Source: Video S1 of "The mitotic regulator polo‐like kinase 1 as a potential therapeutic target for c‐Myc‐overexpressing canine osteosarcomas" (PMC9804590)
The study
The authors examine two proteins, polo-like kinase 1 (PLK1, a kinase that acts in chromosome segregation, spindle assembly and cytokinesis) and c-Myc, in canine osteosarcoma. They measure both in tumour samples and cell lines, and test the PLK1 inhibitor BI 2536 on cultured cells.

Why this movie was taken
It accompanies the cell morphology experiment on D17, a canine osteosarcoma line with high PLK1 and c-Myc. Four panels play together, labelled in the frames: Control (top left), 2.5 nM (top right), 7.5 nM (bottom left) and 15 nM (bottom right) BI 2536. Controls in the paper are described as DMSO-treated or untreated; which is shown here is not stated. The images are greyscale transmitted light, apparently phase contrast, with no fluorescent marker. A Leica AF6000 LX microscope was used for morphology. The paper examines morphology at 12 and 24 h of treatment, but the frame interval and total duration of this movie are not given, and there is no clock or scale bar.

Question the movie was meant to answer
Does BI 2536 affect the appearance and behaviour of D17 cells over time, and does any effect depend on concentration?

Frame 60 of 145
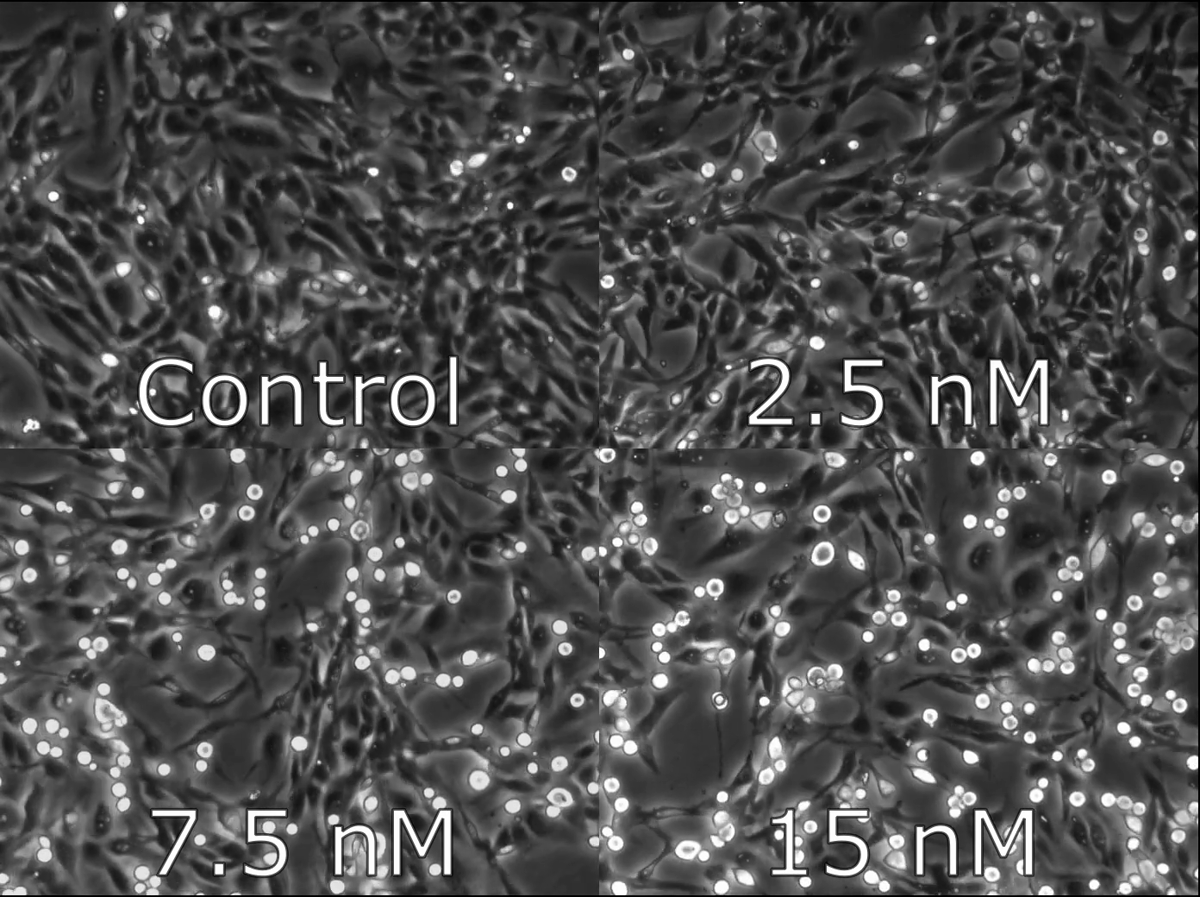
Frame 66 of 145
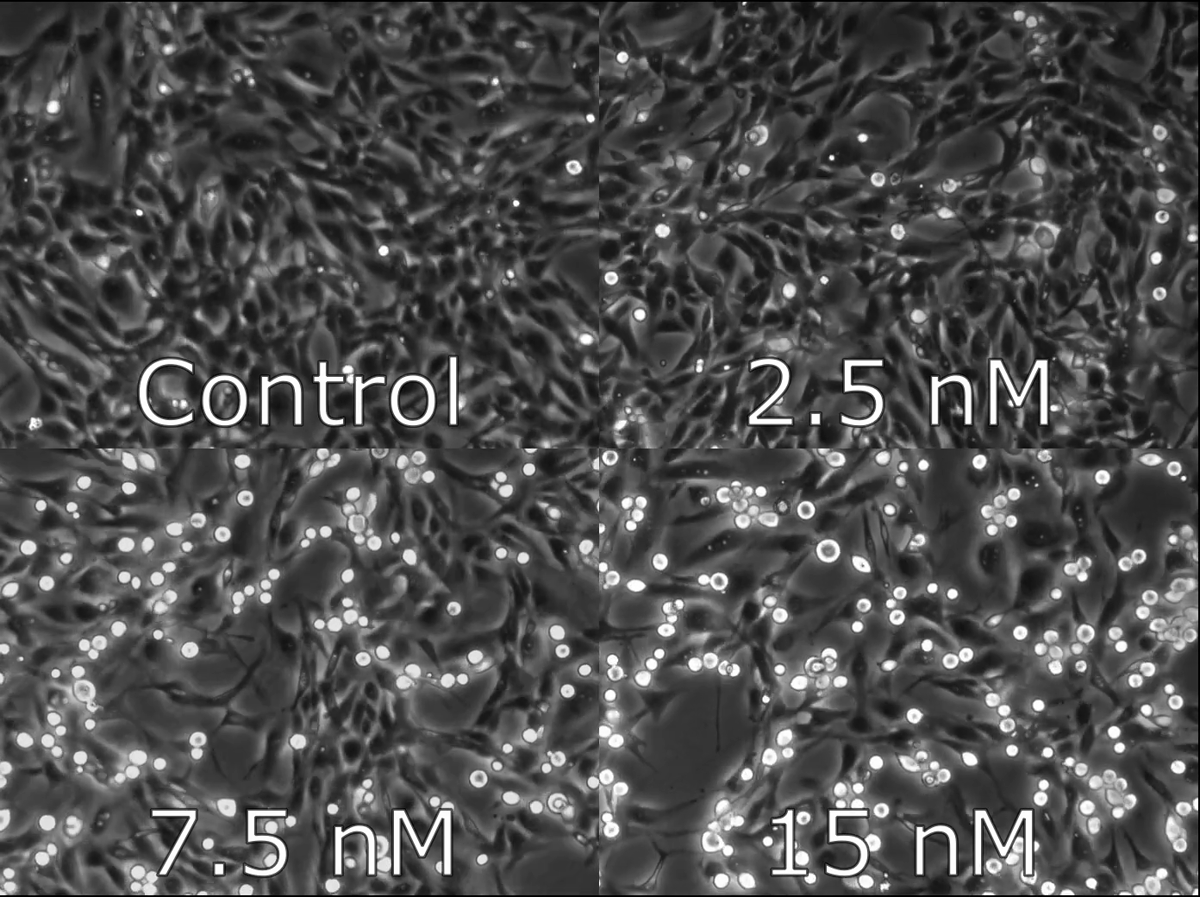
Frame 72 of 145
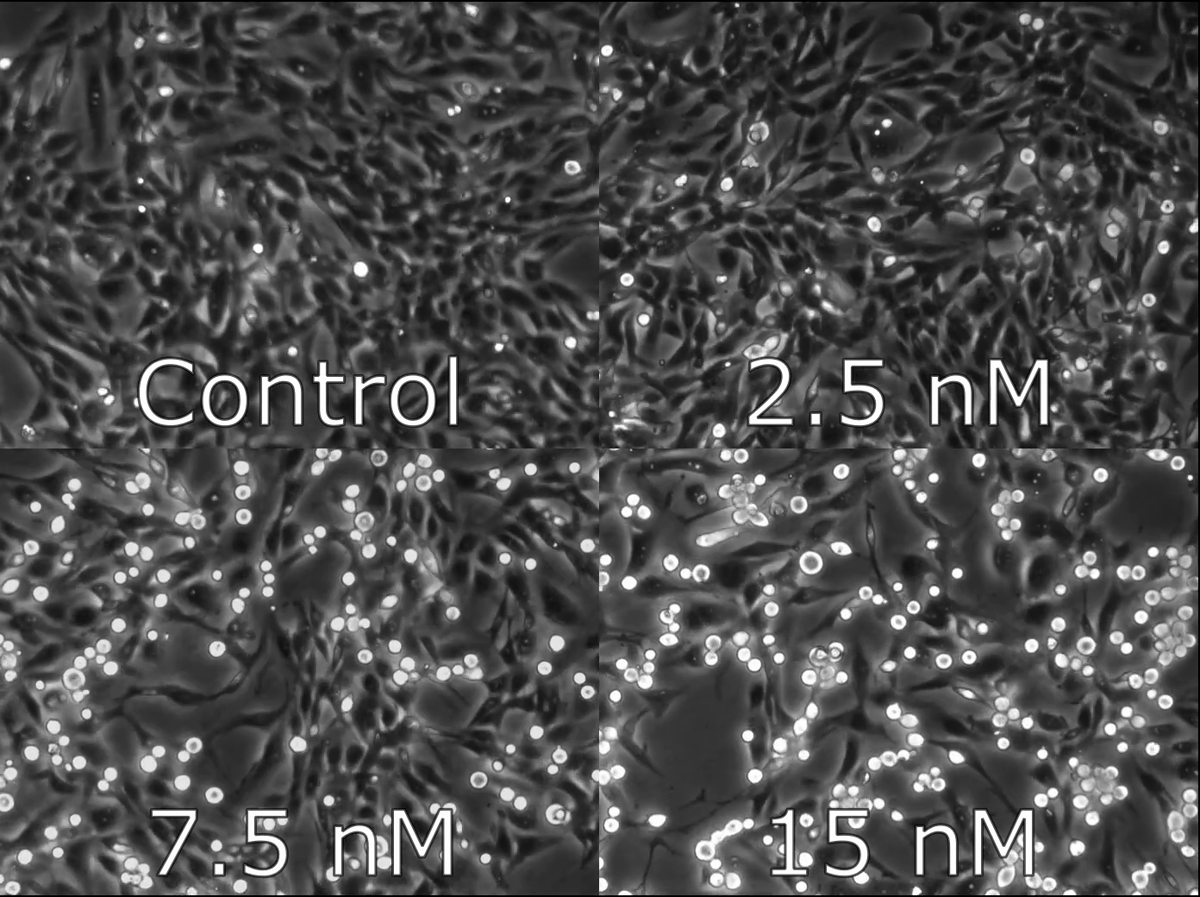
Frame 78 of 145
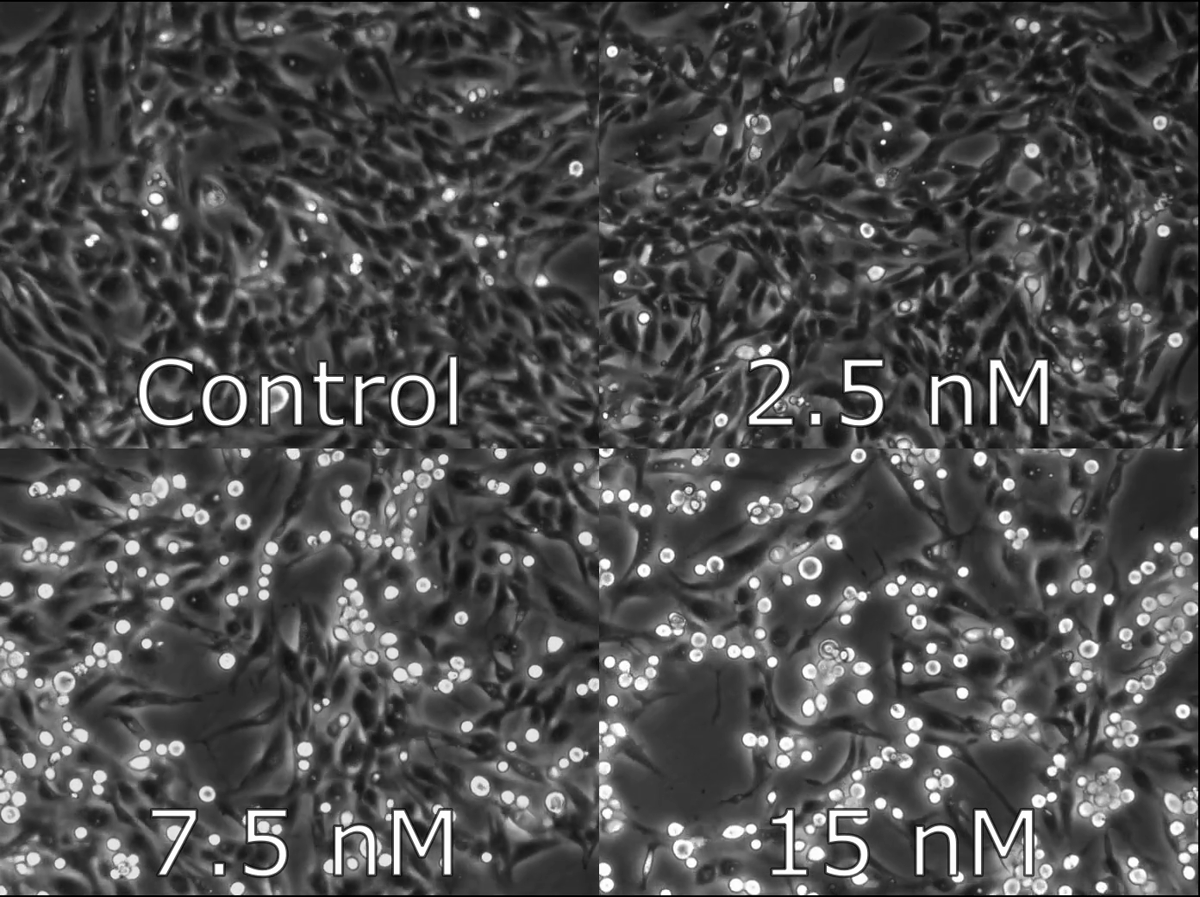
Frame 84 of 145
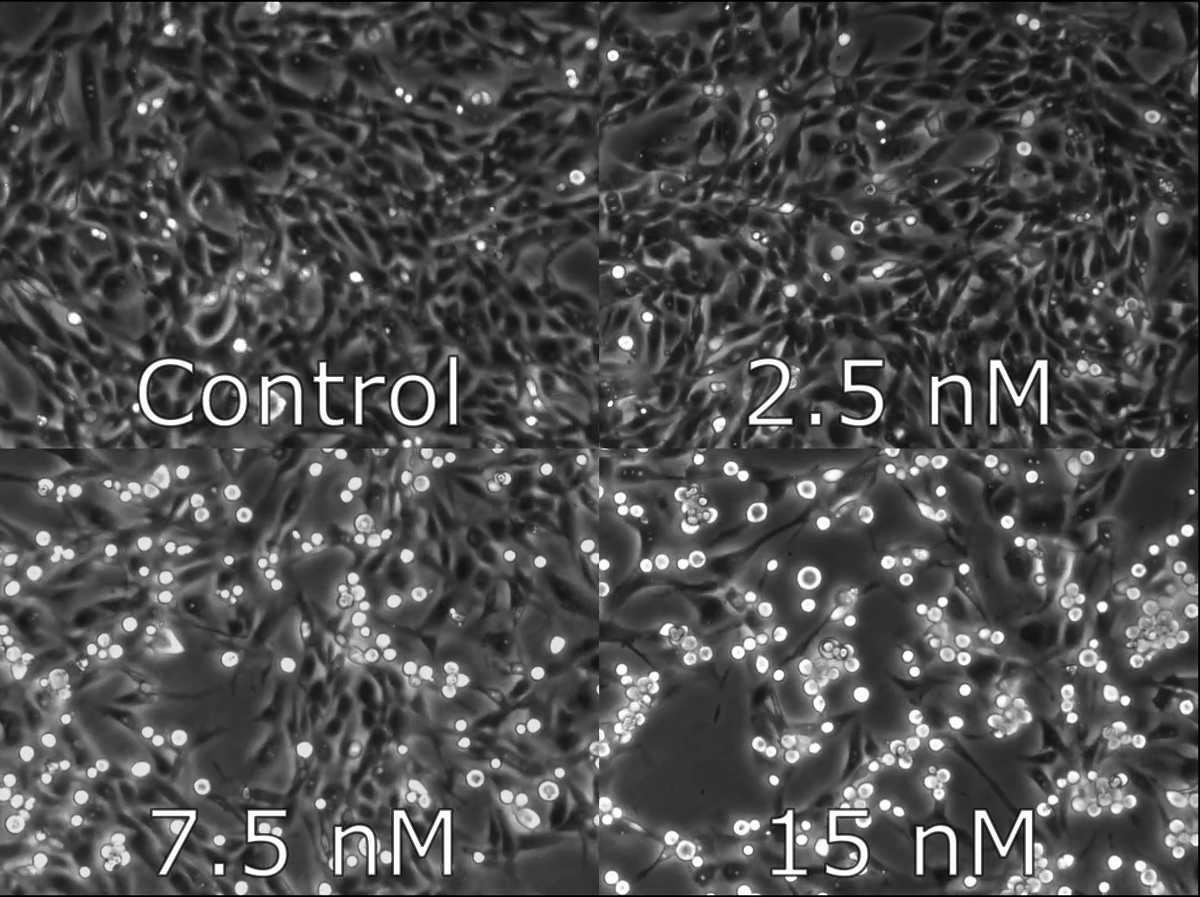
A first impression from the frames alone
A giant rounded cell respreads as a single cell after about 65 frames under the higher drug dose. Seen: a large flat cell contracts at about 57-59 and stays an undivided sphere. Its outline distorts briefly near 122-124. It is a broad pale disc spreading in all directions by 128 and a dark, flat cell by 134, with no visible daughter. Known: cells held by the spindle checkpoint can slip out of mitosis without dividing. Inference: this may be slippage into a polyploid survivor. Spreading in all directions before taking an interphase shape resembles post-mitotic spreading, but a cell that was rounded without being mitotic could also reattach, and the disc could be swelling before lysis if the later dark cell is a different one. Most neighbours end in clumps, so this could be a rare escape route.

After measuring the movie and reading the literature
One giant drug-arrested cell flattens out again undivided
In a dog bone-cancer culture given a drug that blocks cell division, one of ten large rounded cells stayed round for about 11 hours and then flattened as a single undivided cell, and at least one large untreated cell did the same after a shorter time.

At 15 nM BI 2536 most D17 cells round up and gather into clumps. One giant cell does something else, and the first reader described it correctly. No chromatin marker exists in this movie, so whether it was in mitosis cannot be tested; what follows is seen in shape only.

A large flat cell contracts at frames 56-58, is a smooth sphere by 60-61 and stays one. It is oval and then lobed at 121-123; at 126 a thin skirt spreads, and by 133-134 it is a dark, flat single cell that lasts to the final frame. Every frame from 120 to 134 was viewed, with no debris, daughter or incoming cell.

Figure 5 supplies the missing clock. Its 15 nM panels are this field: the 12 h picture matches frame 72 and the 24 h picture best matches frame 145. Frames are about 10 minutes apart, so the rounded state lasted about 11 hours and flattening about 80 minutes. The sphere is visible in the 12 h panel; its flattened remainder is nearly lost in the dark 24 h print.

The best explanation is exit from mitosis without division, usually called slippage (about 70%, inferred). Non-mitotic rounding with reattachment, and failed cytokinesis, remain open.

Three measurements go against the larger claim of an escape into a polyploid survivor. First, it is rare: 1 of about 10 distinct large rounded cells at 15 nM respread, and 0 of about 5 at 7.5 nM; the others mostly ended in or beside clumps, one visibly fragmented, and two had rounded too late to judge. Second, a giant flat cell was there from frame 1, so size is not evidence of newly gained ploidy, and follow-up after flattening is only two hours. Third, 1 of 7 large control tracks also flattened undivided after about 4 hours round, and a smaller control cell flattened at 6-8 with a lumpy nucleus. Other large control cells divided. One control cell that I first counted as a respread is ambiguous and is withdrawn. A smaller 7.5 nM cell also flattened undivided at 93-98. The event is therefore not shown to be drug-specific; only the longer rounded phase, in one cell, differs.

The source paper reports rounding, G2/M arrest and probable polyploid D17 cells, but no passage I read reports respreading. The nearest paper opened, PMC4218841, shows arrest followed by presumed slippage as the main fate of HCT116 in 10 nM BI 2536. What remains new is one timed, already giant canine cell and its untreated counterpart. Labelled histone and longer imaging, scoring giants in control and drug alike, would settle cause and ploidy.

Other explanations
(a) Non-mitotic rounding with later reattachment, about 18%. For: no chromatin marker, and the sphere drifts, so it is loosely held. Against: smooth, long-lasting sphere in a mitotic-arrest setting.
(b) Failed cytokinesis after attempted anaphase rather than slippage, about 10%. For: oval at 121-122, lobed at 123. Against: no furrow or two-lobed stage seen, though a stage shorter than one 10 min interval could be missed.
(c) Lysis with another cell moving in, about 1%. The disc stays centred and becomes the flat cell; a large sphere that does die in this panel blebs and shrinks to a remnant (frames 47-55).
(d) Focus, splice or tracking artefact, below 1%: neighbours stay sharp, the only duplicate is 142/143.

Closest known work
Nearest: PMC4218841 (opened by keyword). HCT116 in 10 nM BI 2536, time-lapse: predominant outcome is transient mitotic arrest then exit, 'presumably through a mitotic slippage mechanism', often senescence; HT-29 die after prolonged arrest. Same drug, similar dose, same kind of fate. What is left as new here: a timed single canine D17 cell, already giant, doing it at 15 nM, and that a large untreated D17 cell also flattens undivided.
PMC2945759 (opened by keyword): 100 nM BI 2536 arrests rat cardiac fibroblasts temporarily, then death or checkpoint slippage and aneuploidy; staining and FACS.
PMC4496220 (opened by keyword): H2B-GFP HeLa tracked for 24 h under BI 2536, scoring arrest, slippage and death.
PMC3006339 (abstract; opened, my words matched nothing): slippage and death compete during mitotic arrest.
A D17 polyploidy and mitosis search gave no slippage paper.

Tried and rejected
Lysis and replacement: rejected. Splices or duplicates at the event: none. Withdrawn after rechecking: a second control cell near (210,190), which I first called a clear respread. It pales at 50 but remains a refractile, lumpy body to at least frame 92, so its fate is ambiguous. Corrected: the number of large cells at 15 nM is about 10, not 3; one that rounded at about frame 31 probably stays round to about 128 and ends in a clump.
Automatic screen of rounded tracks of 8 or more frames with a quiet end: 7 of 21 (control), 17 of 42 (2.5 nM), 18 of 236 (7.5 nM), 31 of 255 (15 nM). It re-found the giant cell; by eye the giant was the only clear respread at 15 nM, the rest moving, merging, shrinking, leaving the field or unclear. Tracks break in clumps, so these are not rates. A changed-area measure was too affected by drift and neighbours to use.

